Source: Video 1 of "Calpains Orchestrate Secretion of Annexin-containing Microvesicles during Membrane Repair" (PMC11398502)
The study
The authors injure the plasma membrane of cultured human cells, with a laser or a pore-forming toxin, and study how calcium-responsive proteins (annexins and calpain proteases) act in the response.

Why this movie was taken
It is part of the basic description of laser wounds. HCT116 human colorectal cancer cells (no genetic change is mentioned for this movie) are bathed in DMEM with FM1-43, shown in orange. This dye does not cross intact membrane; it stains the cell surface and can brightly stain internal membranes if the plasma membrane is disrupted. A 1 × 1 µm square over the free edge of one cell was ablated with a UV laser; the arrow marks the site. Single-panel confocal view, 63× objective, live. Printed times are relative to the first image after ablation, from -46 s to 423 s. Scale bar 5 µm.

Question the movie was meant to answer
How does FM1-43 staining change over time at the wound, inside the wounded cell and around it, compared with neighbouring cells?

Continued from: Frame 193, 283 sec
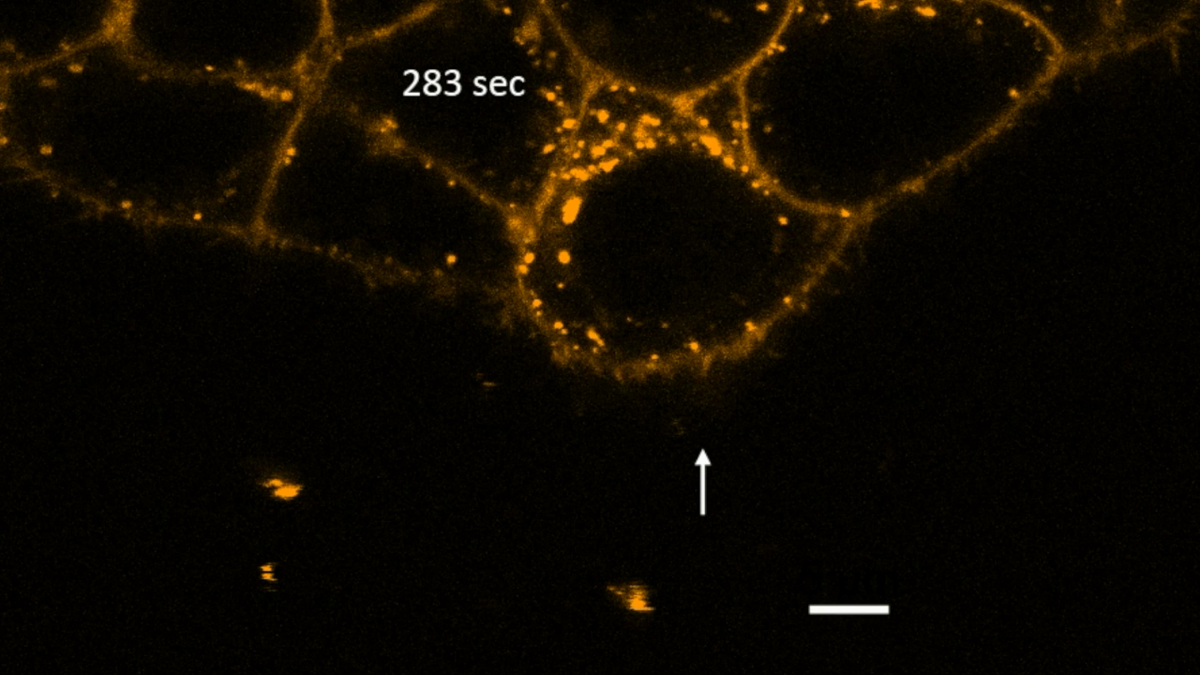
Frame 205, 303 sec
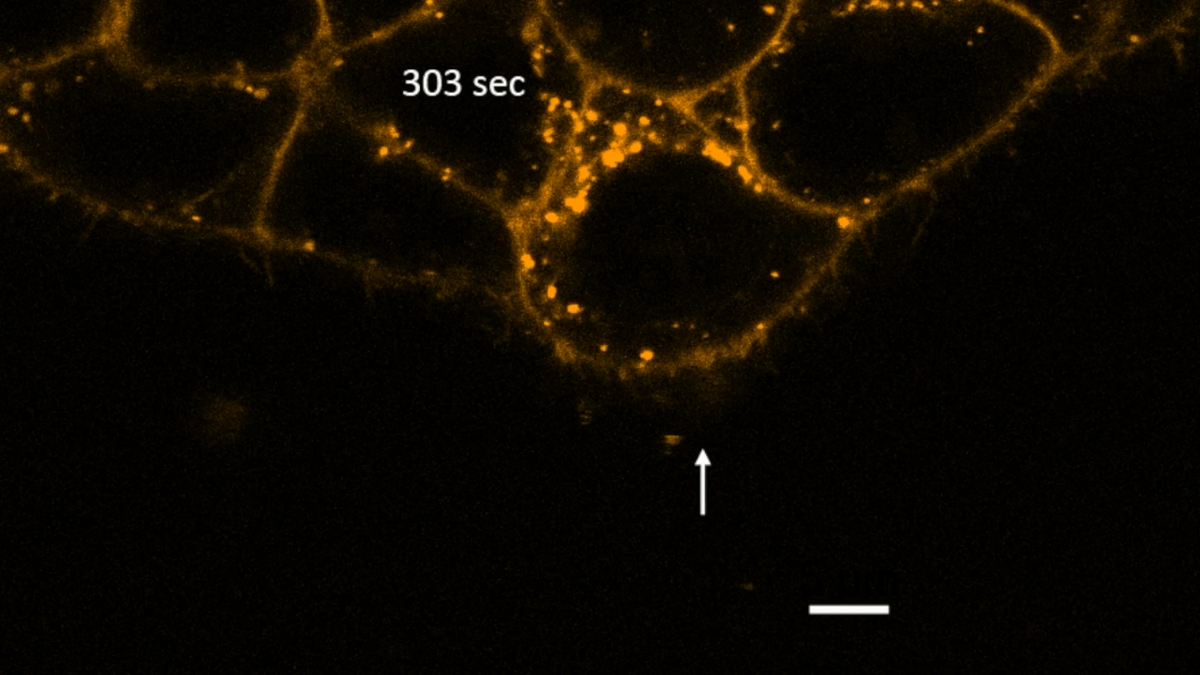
The wounded cell keeps its barrier to visible dye spread while its stained vesicles regroup beside the nucleus. Many separate puncta in the perinuclear arc give way to fewer, chunkier clusters. The large body swells into a lobed mass at 293 s, but by 303 s it is smaller and irregular, while another cluster lies farther along the arc. This favours endosomes or lysosomes docking and separating, or moving through the optical section, over one stable fused compartment. On the free flank beside the injury, cytoplasmic haze dims toward its level before ablation, and the heightened surface staining there also begins to relax. There is thus no sign of renewed leakage; dye leaving those membranes, or the cell changing shape within the optical section, could explain the fall.

At the injury, a dim, blurred haze persists just outside the otherwise continuous edge. Some damaged membrane may therefore remain attached above or below the optical section, making the earlier inference of knot loss less secure. The three large clumps vanish by 293 s; at 303 s a defocused blob about 30 µm from the wound and small streaked specks 3-5 µm off the wounded edge suggest fragments drifting in depth, though their origin remains unknown.

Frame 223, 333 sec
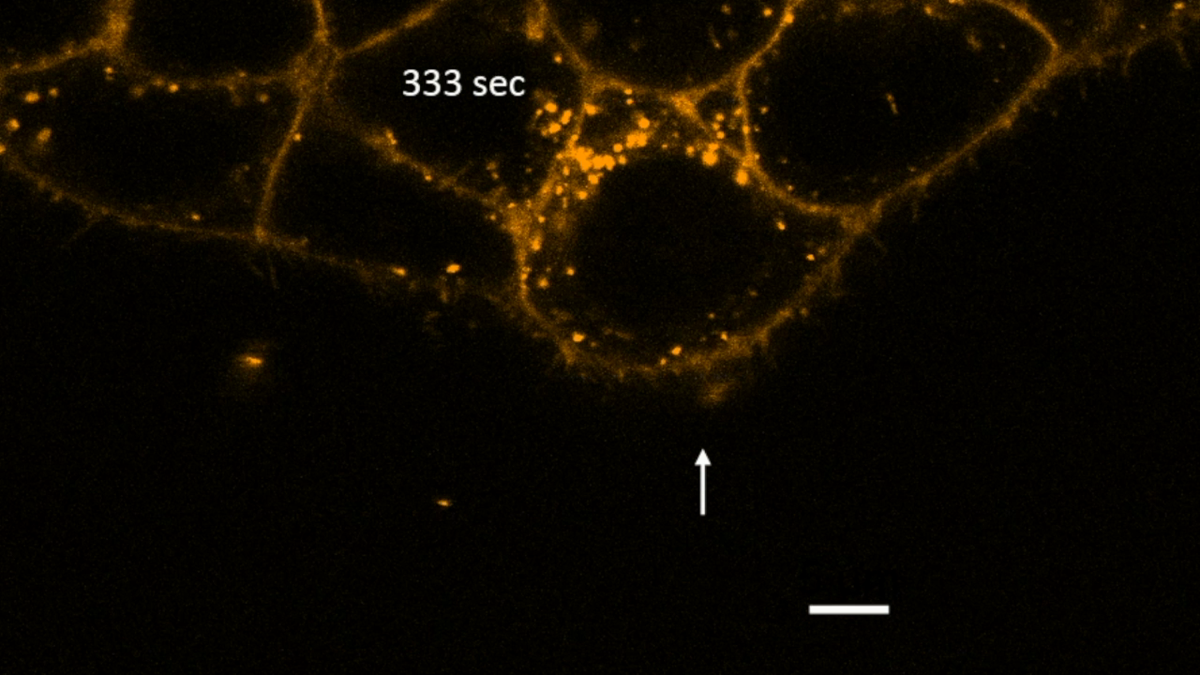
The wounded cell shows dyed membrane at the injury again, while its surface gives no sign of renewed dye entry. The dim haze outside the edge persists at 313 s, a compact bright focus of about 1 µm² appears just outside the surface at 323 s, and by 333 s only a small tuft remains about 1-2 µm out. Attached membrane swinging through the optical section would explain this, but so would a fragment drifting past, since the focus shows in one image only. The recurring haze at the same place nevertheless makes complete loss of the knot, suggested around 223-263 s, less certain.

Inside, stained compartments keep regrouping. A large body beside the nucleus at 323 s is no longer distinct by 333 s, when smaller bodies crowd along the nuclear side away from the wound. This again fits endosomes or lysosomes docking and separating, or moving in depth. The nuclear rim and cytoplasm remain faint, and neighbours also carry bright puncta, so endocytosis remains a likely contributor.

In the medium, the blurred clump nearly 30 µm away sharpens by 333 s, consistent with debris drifting in depth.

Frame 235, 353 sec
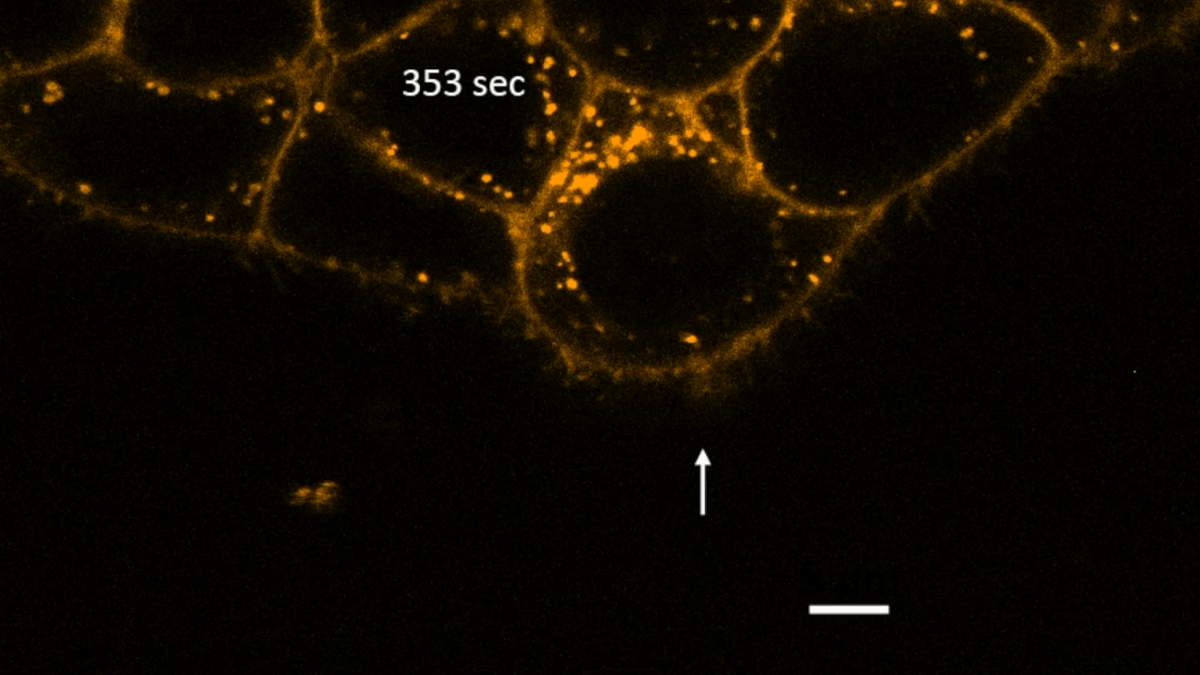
The wounded cell keeps out further visible dye while its endosomes or lysosomes continue to shuffle beside the nucleus. By 343 s, puncta on the nuclear side away from the wound form a large bright cluster with smaller groups nearby. By 353 s, this has given way to elongated clusters spread along the arc, again fitting reversible docking or movement in depth better than lasting fusion. Several puncta beneath the wounded edge leave the section by 343 s, and one brighter body lies there at 353 s. Its position alone does not show a role in repair. Neighbours also carry numerous bright puncta, consistent with continuing endocytosis.

At the injury, the tuft fades to a broad, dim haze against a continuous surface, probably residual membrane lying mostly outside the optical section. The faint nuclear rim is now hard to trace, and the free-flank cytoplasm stays almost as dark as before injury. This is the opposite of continued leakage, so resealing remains likely but unproven; a shift of the nucleus within the section could also hide the rim. About 25 µm away, a grainy, lobed clump at 353 s looks like a loose cluster of several vesicles, though its origin is still untraced.

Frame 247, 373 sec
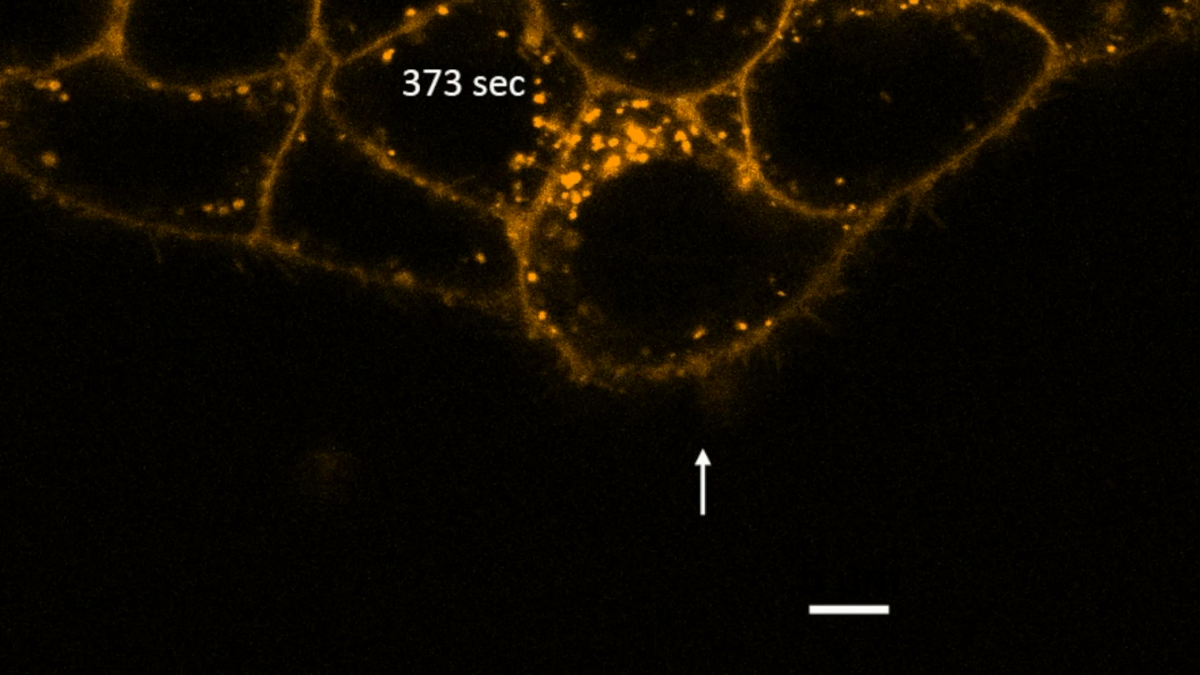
The wounded cell still shows no renewed dye spread, and its stained endosomes or lysosomes keep changing places. Bodies crowded along the contact beside the nucleus at 363 s separate into rounder, more distinct clusters by 373 s, while those lining the adjacent flank of the nucleus largely leave the section. Three small puncta now lie just beneath the wounded edge, but the earlier body there had already dimmed and split, so this looks like traffic past the site, not lasting recruitment. The neighbour across the contact also gathers bright puncta near the shared border, again pointing to endocytosis in uninjured cells.

At the injury, the surface remains continuous with only a dim haze outside, consistent with residual membrane out of focus and a resealed, though untested, barrier.

The clump about 25 µm away becomes compact and very bright at 363 s, then a faint blur by 373 s. Tumbling and drifting in depth explain this better than changing dye content, so its brightness cannot measure how much membrane was shed.

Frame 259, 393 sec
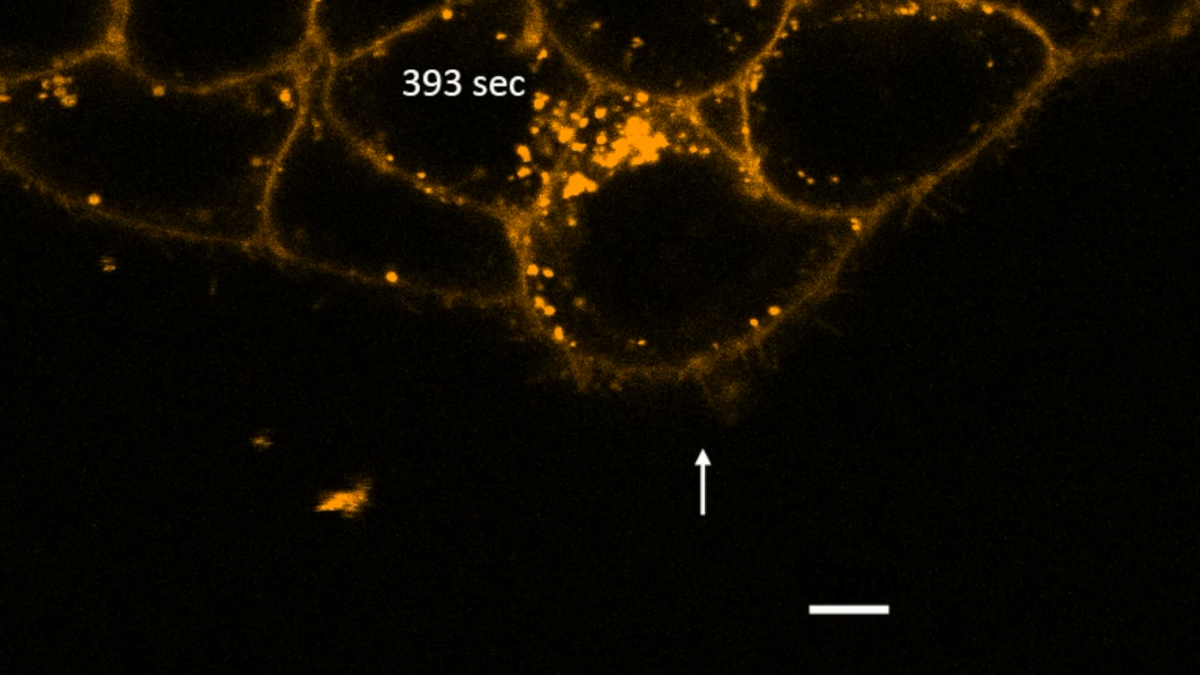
The wounded cell gathers its stained endosomes or lysosomes back into one juxtanuclear mass, with no sign of new dye spread. The separate bodies of 373 s crowd together by 383 s and form a large, lobed cluster by 393 s, with a smaller clump beside it. Similar masses have repeatedly formed and dispersed in this region, so it may be a collection point near the centrosome, where dynein commonly brings such compartments; no marker here tests that. Docking is enough to explain the mass, and fusion cannot be resolved.

Paired puncta now line the contact-side flank, while those beneath the wounded edge thin out to one small punctum, again arguing against lasting recruitment to the injury. The neighbour across the contact also holds clustered puncta.

At the injury, the haze sharpens into a faint tuft about 2 µm outside a continuous edge, supporting residual, loosely attached membrane. The distant clump returns brightly with a smaller fragment nearby, consistent with debris drifting in depth.

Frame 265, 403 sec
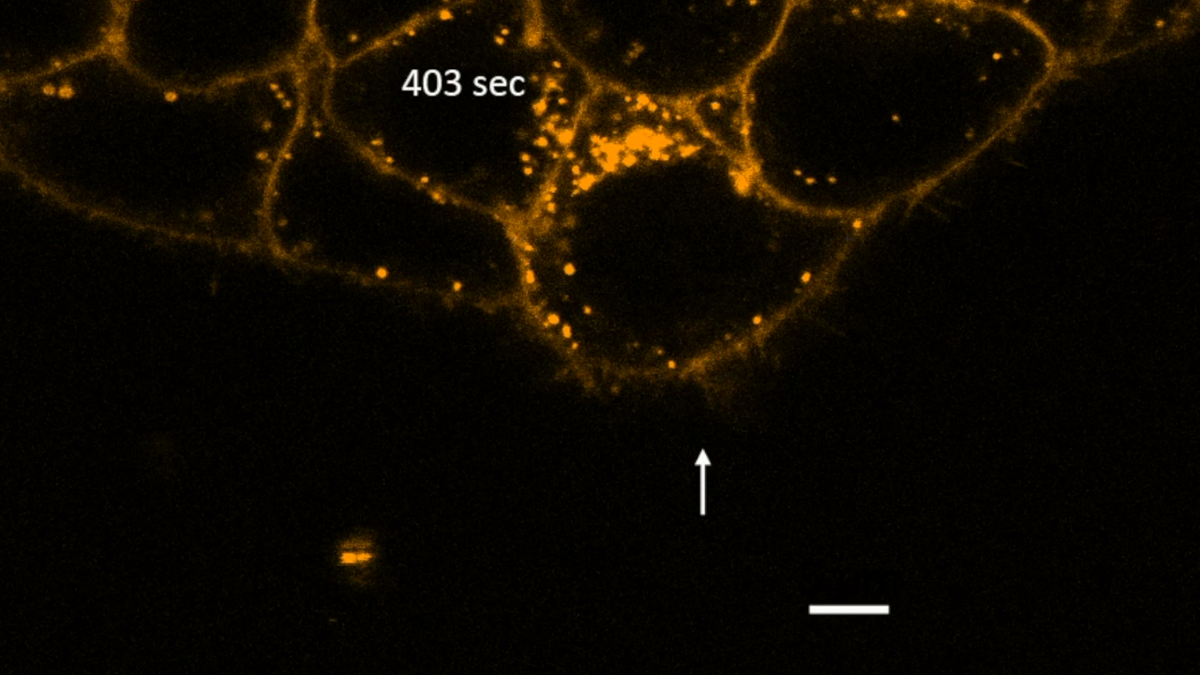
The wounded cell keeps its juxtanuclear endosomes or lysosomes gathered, but the mass loosens from a lobed clump into a flatter band of smaller bodies following the nuclear side away from the wound. The smaller clump beside it also breaks up, again favouring reversible docking over lasting fusion. The contact with the adjacent neighbour is now clearer, and many puncta lie on the neighbour's side, so the crowded region is not all wounded-cell cargo; this supports endocytosis in uninjured cells too. A bright body appears at the junction with another neighbour, but which cell holds it is unclear.

Paired puncta along the target cell's flank shift and separate, and one now lies about 2 µm from the injury just beneath the surface, too little to indicate recruitment. The tuft fades to a dim haze while the edge stays continuous and dye does not spread, still consistent with resealing. The distant clump has moved about 4 µm farther from the cells, supporting free drift.

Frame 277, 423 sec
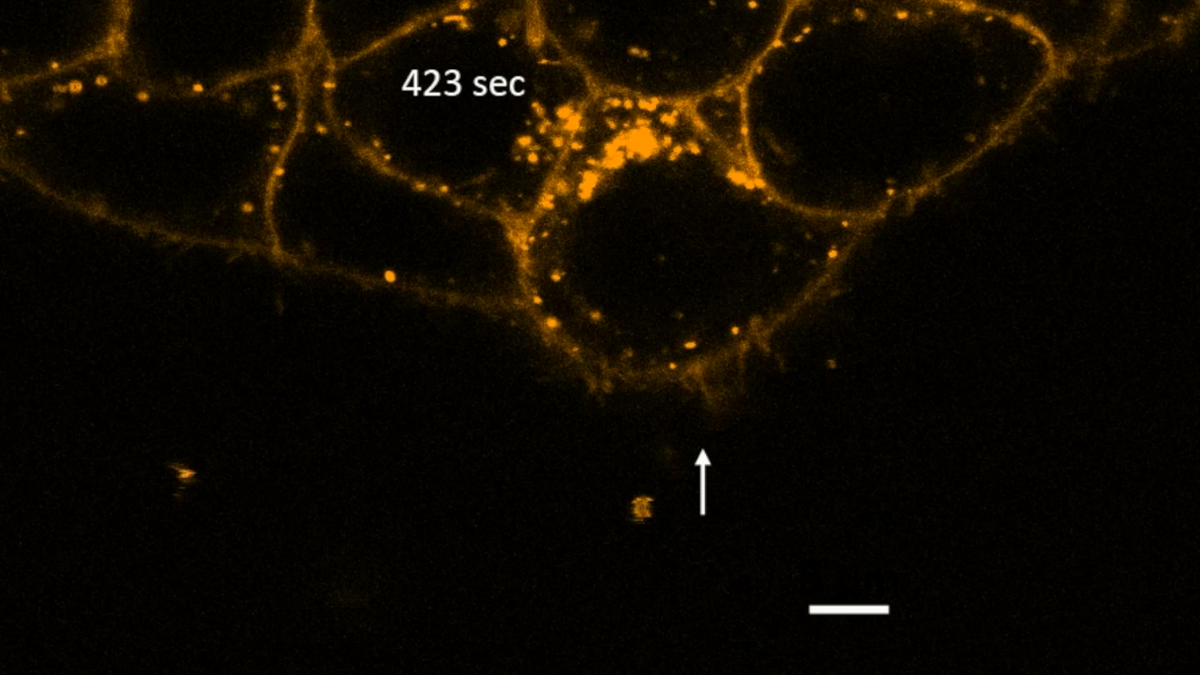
The wounded cell ends the movie with no new dye spread and with only fine projections and haze at the injury. At 413 s a bright fragment lies about 3-4 µm out, and a faint strand from the surface points toward it but fades just short. A similar strand is there at 393 s without the fragment and at 423 s after it has gone, and other fine projections stand nearby, so it may be a filopodium and does not establish a tether. By 423 s a frayed tuft remains, with a vesicle-like clump about 9 µm off the edge. Late, piecemeal shedding is possible, but a dim blob already lay farther out at 413 s, so both fragment and clump may be drifting debris.

Endosomes or lysosomes gather again into a dense juxtanuclear body with an arm curving around the nucleus. Several puncta appear beneath the wounded edge at 413 s, then thin out, fitting traffic more than lasting recruitment. The neighbour across the contact clusters puncta too, consistent with endocytosis.

Overall, dye stayed concentrated at the wound and in vesicles, leaving most cytoplasm and the nucleus dark. Resealing with partial membrane shedding is the likeliest explanation, although closure and annexin or calpain activity were not measured.

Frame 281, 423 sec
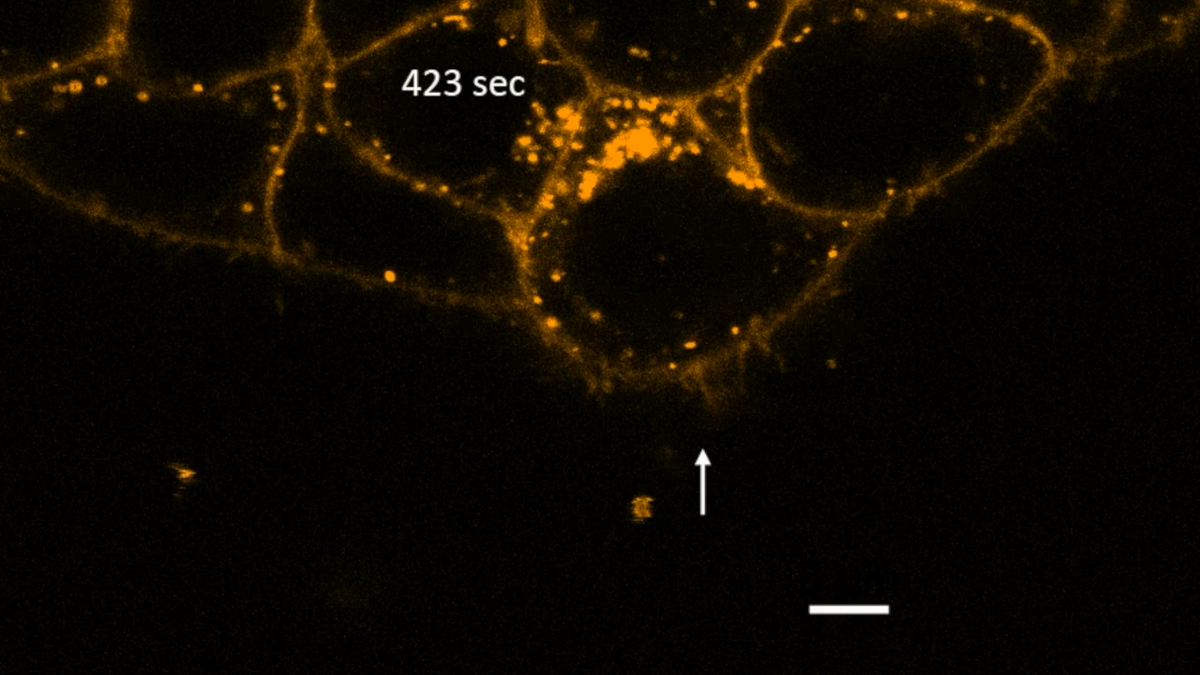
The wounded cell shows no further response here: the clock stays at 423 s and even the drifting fragments keep their positions, so this is the last image held on screen. It adds no evidence that the barrier has stabilised or that vesicle traffic has stopped.

That final state still has a continuous surface, a nucleus and most cytoplasm nearly free of FM1-43, and dye concentrated in juxtanuclear endosomes or lysosomes. This remains consistent with resealing after limited dye entry, with endocytosis probably supplying much of the vesicle signal, as in the neighbours. The tuft at the injury cannot be told apart from the fine projections that fringe the wounded cell's edge on both sides of it, so it may be leftover wound membrane, filopodia or new protrusions.

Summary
Plasma membrane keeps FM1-43 on the outer leaflet and calcium out. A breach lets both in, and in other cells the calcium recruits annexins, calpains and other repair proteins; none is labelled here. Before ablation (-46 s), this HCT116 cell and its neighbours were outlined by dye, with dark interiors; the target cell already held about a dozen puncta, more than adjacent cells. A bright focus marked the wound in the first image afterwards, grew into a 2-3 µm patch by 28 s, peaked at about 7 µm² at 65 s, and shrank until it was lost by 223 s while fragments appeared outside. A faint haze or tuft recurred there to 423 s. Cytoplasmic haze and a faint nuclear rim appeared within the first minute, then partly faded after about 290 s. The wounded flank's surface brightened about 2.5-fold by 163-203 s and partly relaxed. From about 56 s, puncta accumulated beside the nucleus, forming a dense, changing cluster by 423 s. Dye never flooded the cytoplasm or nucleus. Limited entry, partial shedding of damaged membrane and resealing is the likeliest account, but closure was not measured.

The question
The movie answers this clearly for one cell's staining pattern, but only partly for its causes. At the wound, FM1-43 rises quickly (28 s), peaks near 65 s, persists as a smaller patch (163 s), then falls nearly to the level of adjacent membrane (from 223 s, with one brief return at 323 s). Inside, faint haze and a nuclear rim appear early and later dim, while juxtanuclear puncta increase about threefold (163, 283, 423 s). Outside, dyed fragments drift through the medium (163, 283, 423 s). Neighbours keep their outlines and dark cytoplasm, and show no comparable patch, rim or edge brightening; they gain puncta too, and the neighbour across the contact does so by a similar or larger factor. One optical section and one wounded cell cannot separate leakage from endocytosis.

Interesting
1. The wounded cell's free edge brightens about 2.5-fold on one flank, 2-5 µm from the injury, then partly relaxes, while neighbours' edges stay nearly constant. The change is clear, its cause uncertain: extra membrane from exocytosis, ruffling, or dye reaching the inner leaflet. In wounded myoblasts early endosomes fuse with the surface [PMC10667805]. Test with a membrane-anchored protein tag, VAMP3 and actin markers, and calcium-free medium.

2. Juxtanuclear puncta grow about threefold in the wounded cell, but it began with more, and the neighbour across the contact rises in proportion. Ordinary dye uptake could explain both; wound-stimulated endocytosis, or a signal such as ATP reaching the neighbour, is possible with low confidence. Test with LAMP1 and Rab5 markers, dye added after resealing, dynamin inhibition, apyrase and unwounded controls.

3. Dyed clumps appear up to about 30 µm away, after the wound patch starts to shrink. Wound membrane may be released piecemeal. Shedding is likely, but the clumps' origin is untraced, and the strand near a fragment at 413 s resembles ordinary fine projections. Test with fast volumetric imaging and a membrane-anchored protein tag in the target cell.

